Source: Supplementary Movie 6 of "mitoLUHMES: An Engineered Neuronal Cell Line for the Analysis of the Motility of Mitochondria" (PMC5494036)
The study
The authors make a line of LUHMES cells (human embryonic mesencephalic cells that differentiate into post-mitotic neurons) expressing GFP and a mitochondrially targeted DsRed2. They film mitochondria in neurites of differentiated cells, and measure their length and movement with and without the neurotoxins CCCP and 6-OHDA.

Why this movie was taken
It belongs to the basic description of how mitochondria behave in these neurites. Live fluorescence microscopy, probably with the 60x objective; only the mitochondrial DsRed2 signal (orange) appears, so the neurite outline is not visible. Labels mark anterograde (towards the neurite extension) to the right and retrograde (towards the cell soma) to the left. A small white arrow is added in some frames. The printed acquisition clock reads 1356.766 s in the first usable frame and 1793.887 s in the last; frame interval is not stated, and it is unsure whether the clip is continuous. Scale bar 10 µm. No toxin is mentioned for this movie, so the cell is probably untreated.

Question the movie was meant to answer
How do individual mitochondria move along the neurite over time, and in which direction?

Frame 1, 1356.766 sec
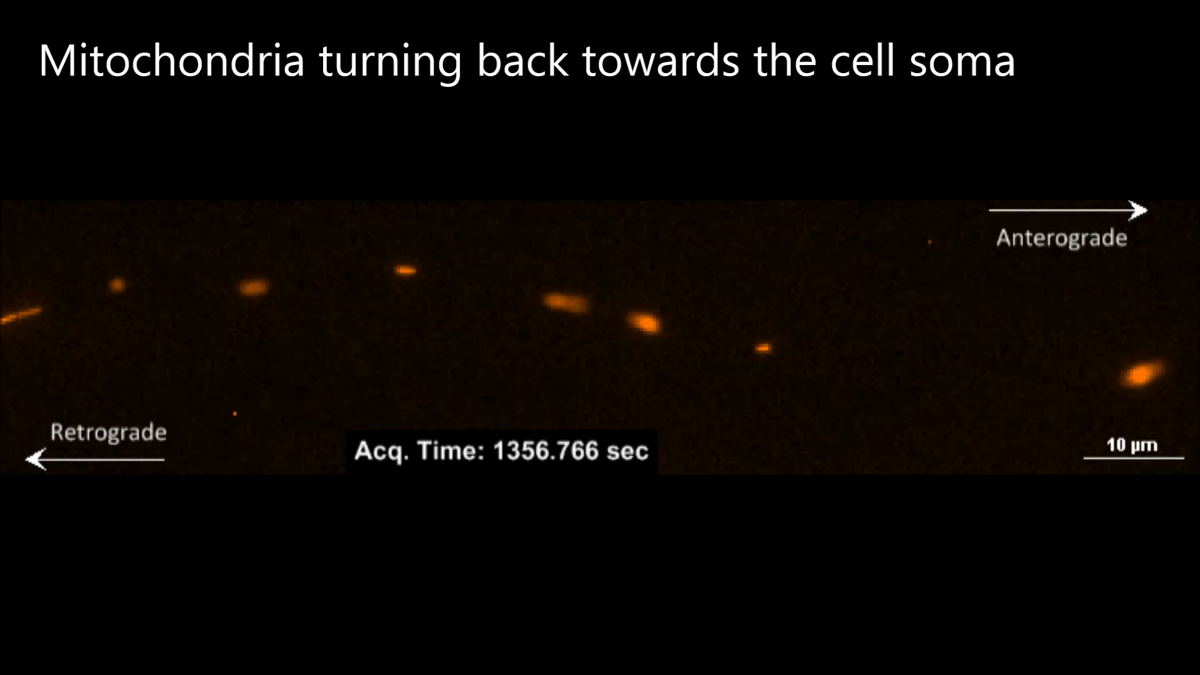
A differentiated LUHMES neuron supplies its long, thin neurite with mitochondria, which make ATP and buffer calcium far from the soma. Work in other neurons shows how they travel: kinesin-1, coupled through Miro and TRAK adaptors, walks them toward microtubule plus ends, and dynein walks them back. In axons, where plus ends point outward, that means kinesin drives anterograde and dynein retrograde runs. Both motors can ride on one organelle, so a mitochondrion can pause or reverse when the balance between them shifts, while anchors such as syntaphilin hold others in place. The movie probes those choices by following single mitochondria, and its title announces reversals toward the soma.

At this moment the neurite holds about eight separate mitochondria, strung along one gently curving path that traces the otherwise invisible process. DsRed2 in the matrix shows them as short rods and dots, roughly 1.5 to 4.5 µm long, rather than a connected network, which is usual for healthy neurites and not in itself a sign of damage. Most lie about 8 to 16 µm apart, but a stretch of nearly 40 µm before the most distal one is empty. A single frame cannot tell which are moving, paused or anchored; even the blurrier ones may simply lie out of focus.

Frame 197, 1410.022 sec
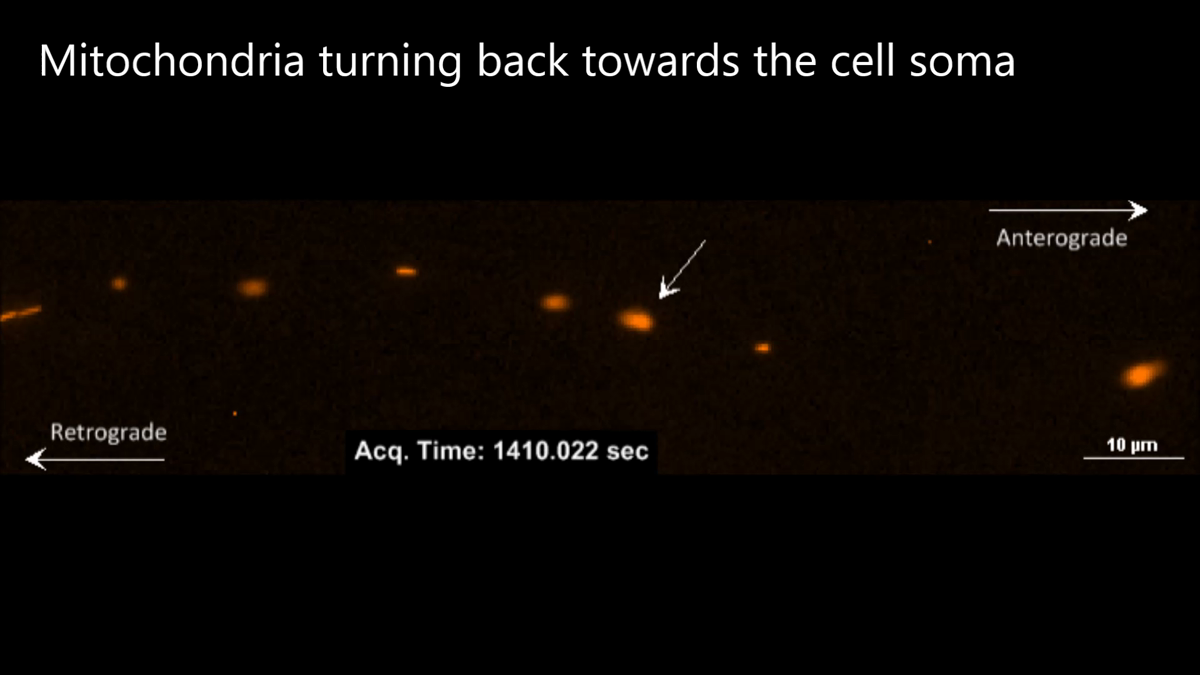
One small mitochondrion makes a short anterograde run while most of its neighbours stay put. The rod just somaward of the brightest mid-neurite mitochondrion resolves into two bodies: the larger keeps its place, while the small, dim one lingers beside it until about 1380 s, then covers nearly 5 µm distally in 7 s, at roughly 0.7 µm/s, a speed that fits kinesin-driven transport. I earlier counted that rod as a single organelle. It may have been two lying together, or one that has just divided, which matrix DsRed2 alone cannot settle.

The traveller halts for a couple of seconds at the somaward end of the bright mitochondrion, and by 1392 s can no longer be distinguished from it. Its matrix may have fused with it, or it may simply be paused alongside on the same narrow track. In the last ten seconds this combined signal shifts somaward by roughly half to one micrometre, perhaps the start of a dynein-driven reversal. The fourth mitochondrion counting from the soma end wobbles back and forth by up to a micrometre, so it is probably loosely tethered or pulled by opposing motors.

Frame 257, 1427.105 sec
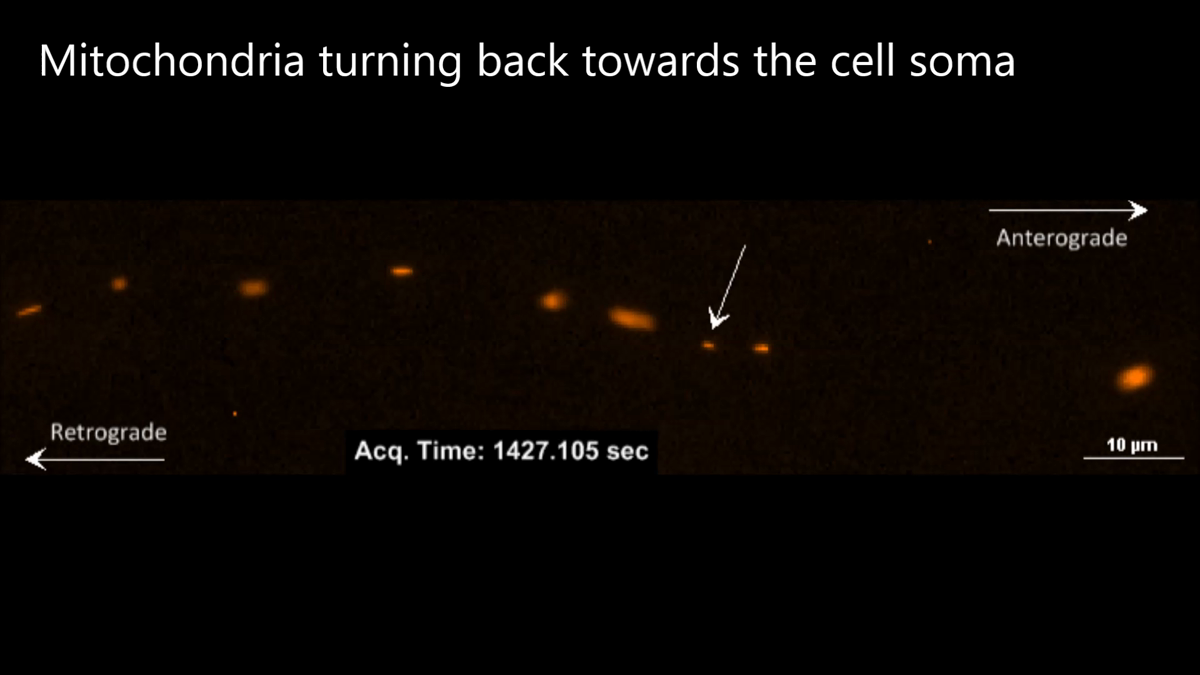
The small mitochondrion resumes its outward journey, so the slight somaward shift I read as a possible reversal was not one. A small body leaves the distal end of the bright mid-neurite mitochondrion by 1418 s. It advances at roughly 0.35 µm/s, then about 1 µm/s, and halts about 5 µm short of the next mitochondrion. That fits kinesin pulling it free and then stalling or disengaging. This is probably the earlier traveller, either released from overlap or split off after a brief fusion; matrix DsRed2 cannot separate these.

The resident changes shape as it lets go: it lengthens from about 2.5 to 3.6 µm, mostly by extending its somaward end, and stays elongated. Its total DsRed2 remains close to what it was before the traveller arrived, so it dims because the same matrix is spread over a longer body. Release of tension or a real membrane link could have reshaped it, so this encounter was probably more than a simple slide past.

Two other mitochondrial signals also resolve into parts. A faint body leaves the most distal mitochondrion and runs anterograde out of view, while the rod at the soma end loses its proximal part, which apparently exits retrograde at about 1424 s. The neurite therefore carries traffic both ways, while the larger bodies stay nearly in place, as if anchored. The marked mitochondrion has paused but has not clearly turned back.

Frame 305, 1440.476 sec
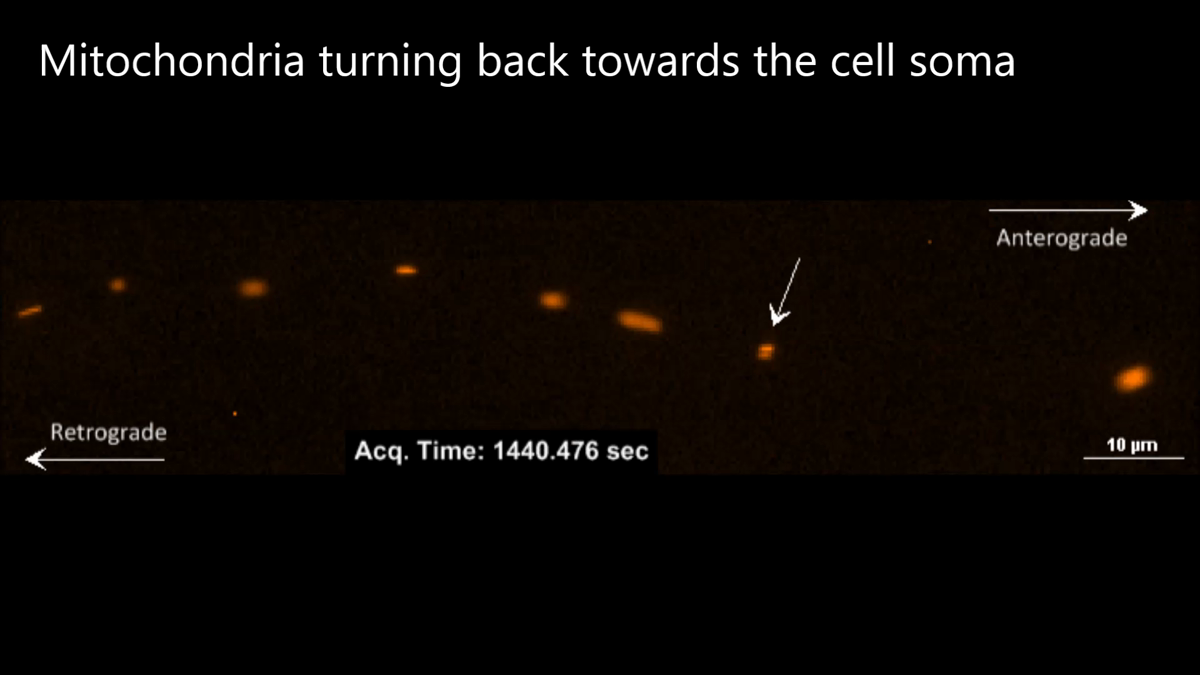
The marked small mitochondrion has resumed its anterograde run, so the halt I reported was only a pause, probably with kinesin still available to re-engage. It creeps at about 0.3 µm/s, speeds up to roughly 1 µm/s by 1434 s, covers nearly 6 µm and draws level with the next small mitochondrion by 1436 s. It then stays there for at least 4 s, without turning back.

The two organelles lie side by side, about half a micrometre apart across the neurite, and still resolve as two bodies. This argues against their having merged into one, although a thin link or contact below resolution remains possible. The traveller probably approached on a neighbouring microtubule and stopped through crowding, tethering or a change in motor activity.

The elongated mitochondrion left behind drifts distally by about 0.7 µm, far slower than a motor run, suggesting a loose anchor or slight movement of the neurite. Most others barely move.

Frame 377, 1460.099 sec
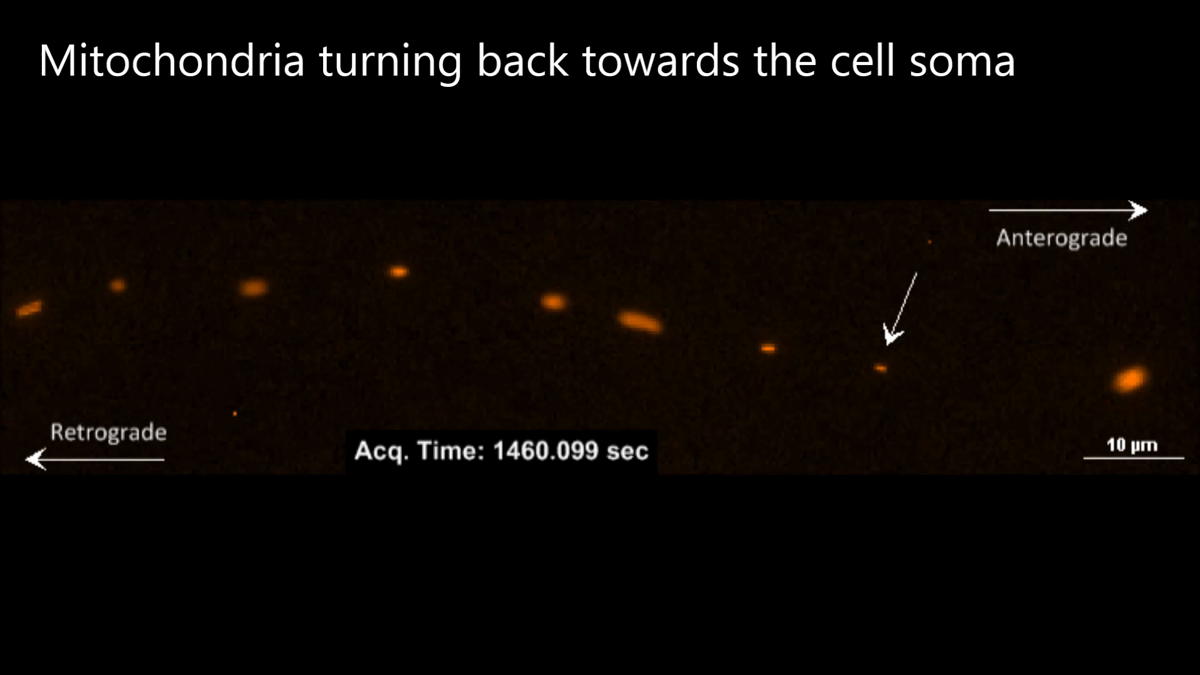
The marked pair separates cleanly, showing that the two mitochondria had only lain alongside each other and had not stably fused. After staying level until about 1444 s, the dimmer one runs anterograde at a steady 0.8-1.0 µm/s, covering some 11 µm by 1457 s, and then holds still for the last three seconds. It is probably the earlier traveller, though their near overlap leaves room for an exchange of roles. A fast, one-way run suggests kinesin working with little opposition from dynein; the new halt shows no reversal yet. The brighter partner stays put, probably tethered.

At the soma end, another small mitochondrion enters from the proximal side by 1457 s, advances at roughly 0.7 µm/s and has drawn level with the resident rod by 1460 s, another side-by-side encounter in the narrow process. It could be the part that left earlier. The fourth mitochondrion from the soma shifts retrograde by about 0.7 µm in the final interval, too little to call a sustained run.

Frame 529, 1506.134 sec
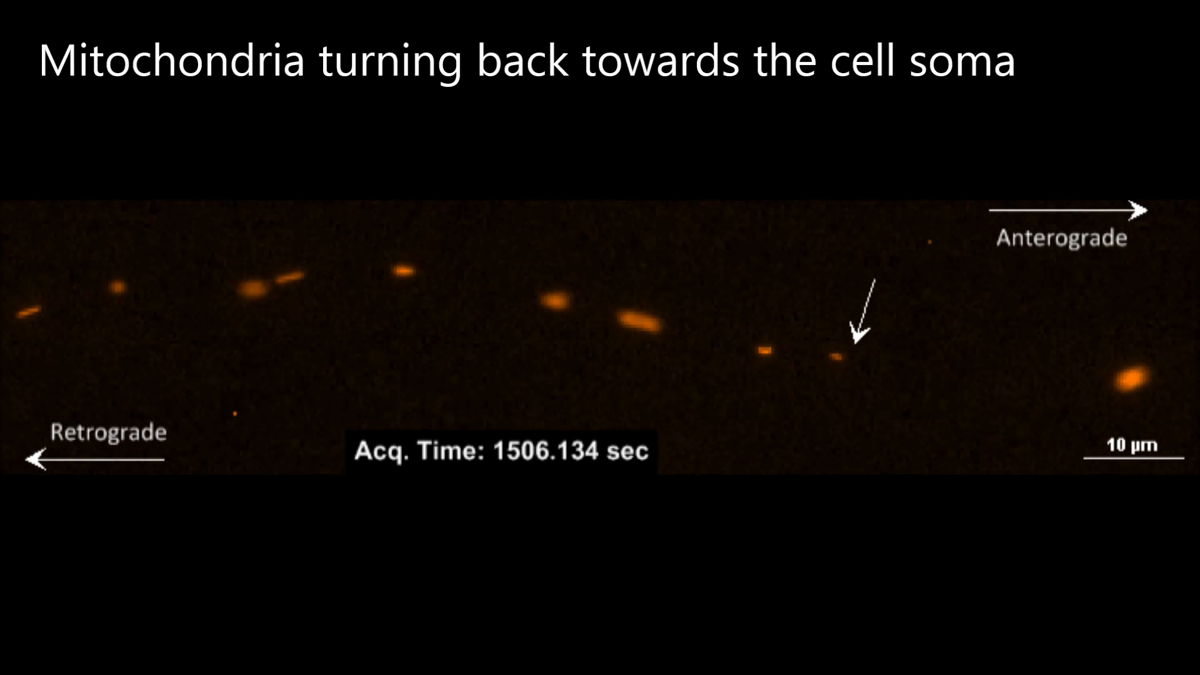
The marked mitochondrion finally turns back toward the soma, the first clear reversal of this traveller. It ends its brief halt, advances another 2 µm or so by about 1474 s, then stays nearly still until at least 1492 s. By 1499 s it has slipped back under 1 µm, and it then runs retrograde at roughly 0.9 µm/s to within about 7 µm of the small mitochondrion it passed earlier. A run as fast as its outward one argues for motor transport rather than drift. Probably kinesin lost its hold during the pause and dynein took over, though hopping to an oppositely oriented microtubule would look the same if polarity is mixed here.

At the soma end, the other small mitochondrion leaves the resident rod and travels about 26 µm anterograde, mostly at 0.5-0.8 µm/s with one slowdown. It passes two residents without dragging them along, so the reversal reflects one organelle's local state, not a neurite-wide failure of outward transport.

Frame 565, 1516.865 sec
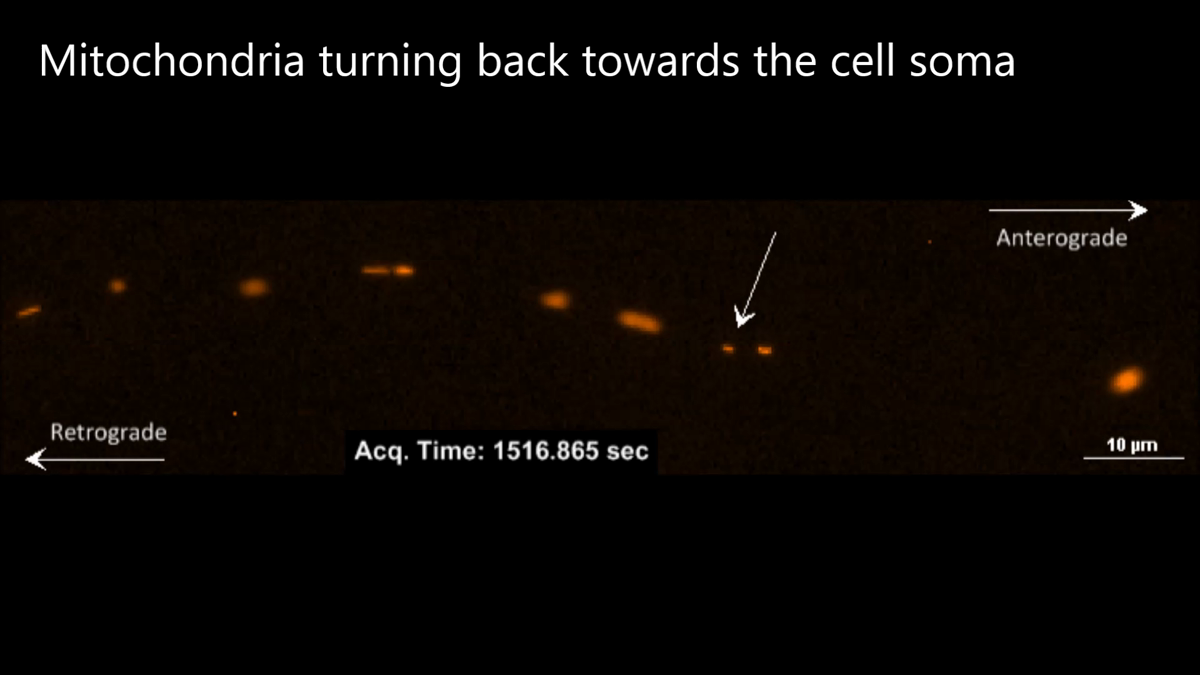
The reversal is now a sustained retrograde run: the marked mitochondrion travels about 11 µm somaward, passing the small resident it had met on its way out. It approaches at roughly 1.2-1.4 µm/s, slows to about 0.5 µm/s as their signals begin to overlap near 1512 s, then emerges on the somaward side and regains its speed. The resident keeps its place and brightness, so this was probably a side-by-side pass rather than lasting fusion, although brief contact cannot be excluded. Dynein probably powers the run, with crowding or friction in the narrow process causing the slowdown. In the last two seconds the traveller slows again to about 0.2 µm/s, nearly 4 µm past the resident.

Meanwhile, the elongated mitochondrion from the soma end continues about 8 µm anterograde, with one slowdown, and ends almost touching the fourth resident. Opposite runs at the same time in one neurite show that direction is set organelle by organelle, probably through each one's own motors and adaptors.

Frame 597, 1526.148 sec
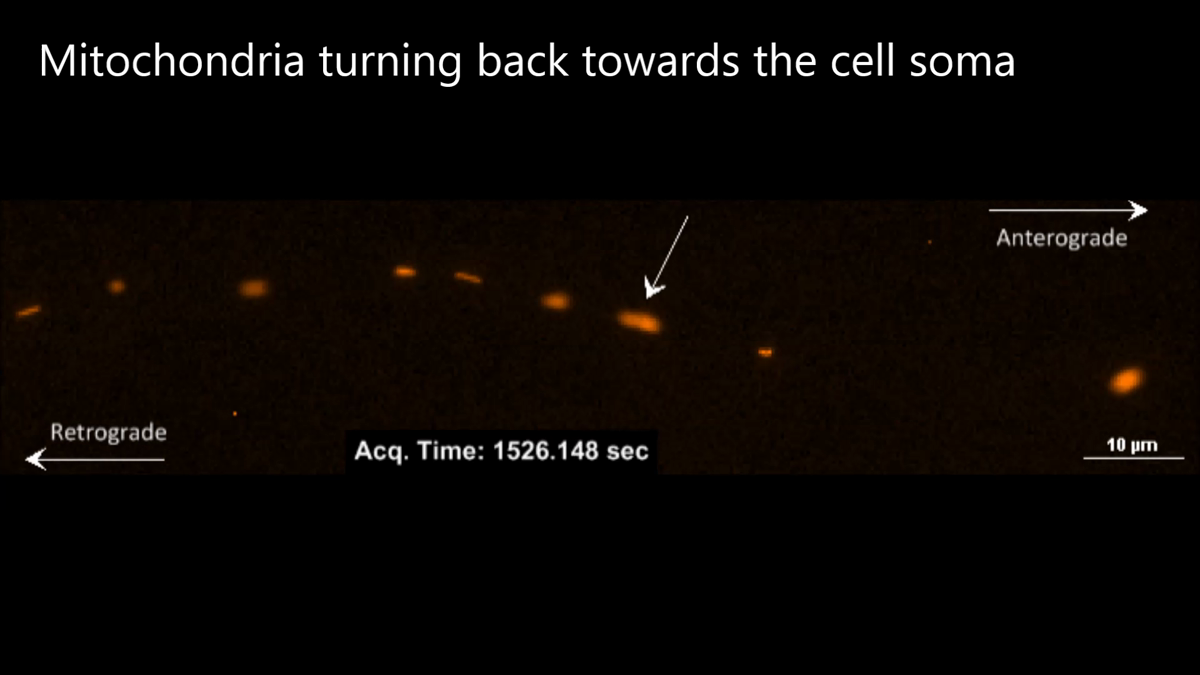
The marked mitochondrion completes its retrograde journey back to the elongated mid-neurite mitochondrion it apparently left around 1418 s, closing a round trip of outward run, pause and return. It covers about 7 µm in uneven steps: a burst near 1.7 µm/s, then alternation between about 0.3 and 1 µm/s. That stop-and-go pattern fits dynein teams meeting obstacles or intermittent opposition from kinesin. By 1524.6 s it lengthens the resident's distal end, and by 1526 s the two signals overlap, brightening its distal half. The extra DsRed2 sits where the newcomer arrived, so simple overlap is enough to explain it; fusion is possible, but spread of its matrix contents through the resident is not evident.

The mitochondrion from the soma end meanwhile passes the fourth resident, overlapping it around 1518 s and emerging distally by 1520 s. It covers about 9 µm anterograde, slowing from roughly 1.4 to 0.6 µm/s after the pass. The resident hardly moves, consistent with firm anchoring.

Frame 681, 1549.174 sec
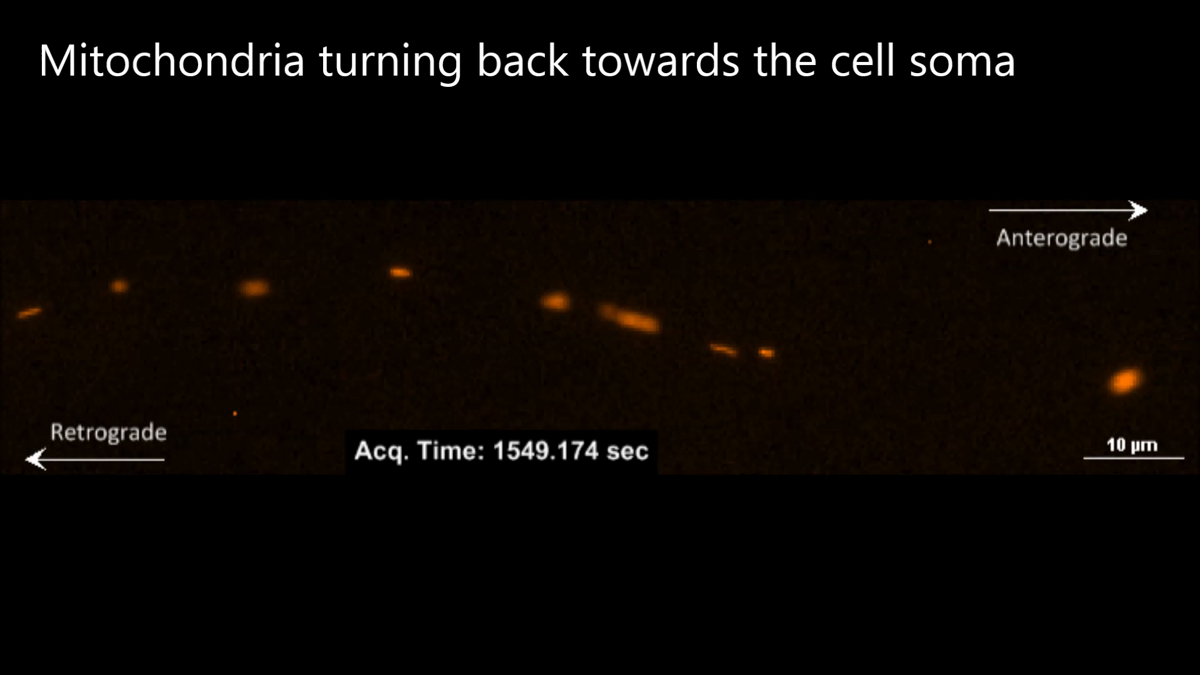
The returning mitochondrion does not stop at the elongated resident as I implied: by 1529 s a dim body protrudes from the resident's somaward end, and by 1533.6 s it stands about 2.5 µm clear. The resident keeps its shape, so the two probably slid past each other, although brief fusion followed by fission, with some exchange of contents, cannot be excluded.

The anterograde mitochondrion then meets this traffic. It slows to about 0.4 µm/s before the fifth resident, passes it, merges visually with the small body near 1537.7 s, and emerges beyond the elongated resident by 1545 s. It covers about 25 µm overall, averaging 1.1 µm/s, and ends roughly 4 µm short of the next small resident. Kinesin evidently carries it past crowded, apparently anchored organelles.

The meeting sets the small mitochondrion back: it moves outward together with the larger one, and by about 1546 s again abuts the elongated resident's somaward end, some 3 µm distal of where they met. The large body that emerges distally and the small one left behind keep their different sizes, so their identities probably were not exchanged. Contact with the passing organelle may have dragged it, or its own kinesin re-engaged; either way its retrograde run is interrupted.

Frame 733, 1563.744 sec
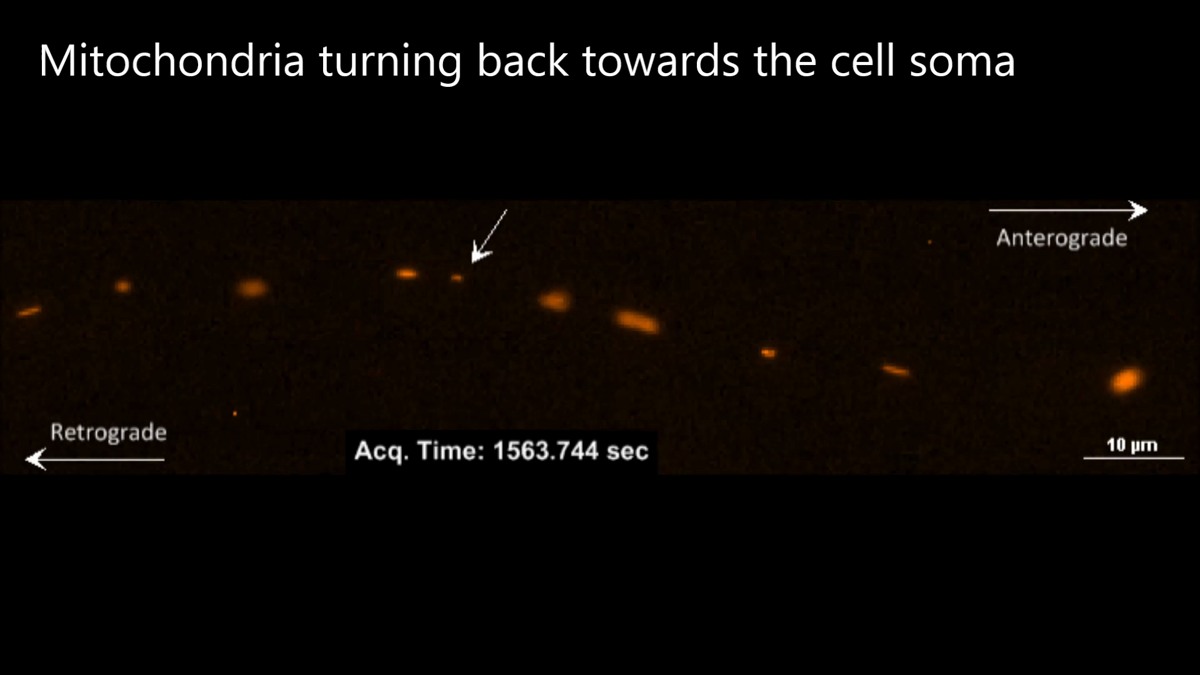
The small mitochondrion beside the elongated resident resumes its journey toward the soma, so the setback from meeting the outward traveller was temporary. It crosses to the fifth resident by 1552 s, overlaps it, and emerges on its somaward side by 1556 s. It covers about 15 µm at a nearly steady 1 µm/s and ends about 5 µm short of the fourth resident. Such regular progress suggests dynein working with little opposition from kinesin, even through a crowded spot. The fifth resident keeps its place and shape, favouring a pass over lasting fusion.

The anterograde mitochondrion also passes its small neighbour, overlapping it near 1552 s and clearing it by 1556 s. It travels about 18 µm, slowing to roughly 0.5 µm/s as they separate, then moving at 1.1-1.5 µm/s into the sparsely occupied distal stretch, probably as contact or crowding eases.

The fourth resident shifts distally by about 1 µm after 1556 s, before the traveller reaches it, so its anchor is probably looser than I suggested.

